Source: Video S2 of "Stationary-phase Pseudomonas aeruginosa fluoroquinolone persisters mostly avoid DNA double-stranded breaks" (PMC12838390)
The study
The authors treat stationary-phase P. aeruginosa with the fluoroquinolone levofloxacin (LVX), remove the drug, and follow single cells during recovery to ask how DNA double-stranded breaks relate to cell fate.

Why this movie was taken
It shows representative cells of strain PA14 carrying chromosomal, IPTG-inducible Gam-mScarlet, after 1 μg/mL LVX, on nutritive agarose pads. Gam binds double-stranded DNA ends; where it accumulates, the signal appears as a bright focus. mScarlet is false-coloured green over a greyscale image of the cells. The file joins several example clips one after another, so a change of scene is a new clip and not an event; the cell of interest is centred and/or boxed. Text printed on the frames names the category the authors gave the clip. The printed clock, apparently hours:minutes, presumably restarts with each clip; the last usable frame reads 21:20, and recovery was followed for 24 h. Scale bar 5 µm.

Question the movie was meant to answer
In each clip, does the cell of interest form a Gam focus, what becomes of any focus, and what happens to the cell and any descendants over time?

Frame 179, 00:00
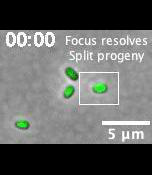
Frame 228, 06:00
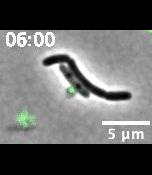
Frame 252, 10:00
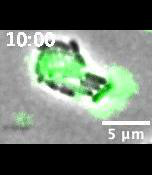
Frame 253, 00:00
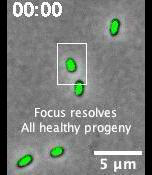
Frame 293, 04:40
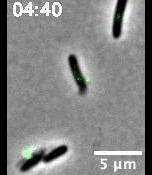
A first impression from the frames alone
Apparent recovery followed by near-synchronous, clustered lysis of sisters hours after focus loss. Seen: an 11 µm filament loses its Gam signal, divides into about fifteen near-normal rods, and much of one contiguous group then lyses between 08:40 and 08:50, with further single lyses by 09:40 and 10:00. Sister rods on the right barely lengthen beforehand. Inference: the timing looks like an inherited programme or shared damage rather than independent random deaths. The RecA-linked pyocin-cluster endolysin Lys is one candidate; loss of an essential locus or diluted proteins in daughters without complete chromosomes is another.

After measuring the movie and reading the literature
One recovering colony: some cells stall, some burst
In one small colony grown from a bacterium that survived an antibiotic, a few touching cells burst within the same ten minutes, while four cells in another part stood still for about 40 minutes before two cells there burst one after the other.

What could not be tested comes first. The claim of inherited, synchronous death needs death times for every descendant, compared with a shuffled tree, over many lineages. Here there is one lineage, in 1 of 5 PA14 clips, and the rods in the dense left group cannot be followed singly. No mutant, pyocin reporter or nucleoid label exists in these data. At the lower bound of two left and two right deaths, two falling in one interval would occur by chance 42% of the time.

What is seen: a filament labelled 'focus resolves, split progeny' divides into a two-armed colony by 08:00. Between 08:40 and 08:50 a few inner rods of the left arm lose their phase outlines and a green cloud appears. Two rods of the right arm disappear, by 09:40 and 10:00. The left cloud equals about 2-3 single-lysis clouds, a lower bound because of clipping. The outer left ring stays rod-shaped to the end. Green overstates death: coated rods in clips 2 and 3 and in PAO1 go on dividing. A dead neighbour in the left arm is not a descendant.

The stall is partly upheld. Four of four resolvable right-arm rods barely change from 08:50 to 09:30, and the terminal rod's length is flat from 08:30, while a peripheral rod in clip 5 lengthens plainly over a similar span. My earlier statement that arrest began at 08:10, before the burst, is withdrawn: the top right rod still lengthened after that, and dark area can flatten in a colony that grows (PAO1 clip 3). So the stall precedes that arm's own lyses by about 40-60 minutes but not demonstrably the left burst. Left-arm growth is unmeasurable.

The cause is inferred. Shared damage or a pyocin-lysis state is plausible because PA14 sister clusters are known to switch on pyocin genes together and lyse (PMC8609362) and levofloxacin-induced explosive lysis is absent in recA mutants (PMC10896071). Both differ in trigger or timing. Chance and local stress remain open, although neighbours of lysed cells elsewhere keep growing.

Figs 1, 2, S1 and S2, the text, methods and captions report the split-progeny category but not late grouped lysis or stalling. Video S1 has one local loss of outlines in the matching clip, with growth around it. What remains is one illustration of a known kind of event, and a reminder that focus loss and a few divisions need not mean that all descendants are healthy.

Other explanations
(a) A few lyses (2-3 by green, lower bound) with debris coating neighbours exaggerate the cluster: about 0.6 as a description of extent, compatible with any cause. For: cloud size, persistent ring, coated dividing rods elsewhere. Against: several inner outlines disappear in phase.
(b) Chance coincidence of independent deaths: about 0.3. Simulated over 12 intervals, at least 2 of 4 in one interval happens 42% of the time, 3 of 5 6%, 4 of 6 0.7%. The lower bound of 2 left plus 2 right deaths gives the 42% case, which speaks against any claim of synchrony; the clip was also picked after seeing it.
(c) Contagion or local stress from the burst: about 0.15. For: contiguity, and firm right-arm stasis begins around the burst. Against: neighbours of lysed cells keep growing in clips 2, 3 and 5 and in PAO1.
(d) Daughters lacking whole chromosomes or essential loci: about 0.2, overlaps with the best explanation; no nucleoid label.
(e) Phototoxicity, nutrients or focus: about 0.05-0.1; other clips with the same interval keep growing, but light can stimulate explosive lysis.

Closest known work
Nearest, passages opened: PMC8609362. PA14 xerC mutant; sister clusters express a pyocin reporter at about the same time and cells lyse explosively, trigger inferred a few divisions earlier. Same: strain and clustered sister lysis. Differs: RecA-independent genetic trigger, no drug recovery. Left as new here: only one illustration of grouped lysis in the progeny of a fluoroquinolone persister after focus loss, without mechanism.
PMC10896071 (passages opened): same lab, levofloxacin, explosive lysis absent in recA mutants; during treatment.
PMC4834629 (passages opened): Lys-dependent explosive lysis, increased by ciprofloxacin; biofilms.
PMC6414640 (passages opened): E. coli ofloxacin persisters filament, septate at many sites, many daughters continue.
PMC6682600 (passages opened): pyocin lysis genes and ciprofloxacin susceptibility, bulk.
PMC12413089 (passages opened): nothing on progeny lysis in the passages returned.
PMC4348357 (search abstract only): kin lysis as a danger signal.

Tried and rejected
Filled outline area: fails after frame 242 and under halos. Left-arm mask change, 0.30-0.60 after the burst: does not show arrest. Dark area as growth measure in packed colonies: near flat in PAO1 clip 3 although the colony grows, so the 08:10 arrest onset is withdrawn. PAO1 whole-box areas include neighbours and are not a control. Burst-probability test: depends on an unknown count and at the lower bound is 42%. Green area as a death count: live rods become green. Kin-versus-shuffled-tree test: could not be run.

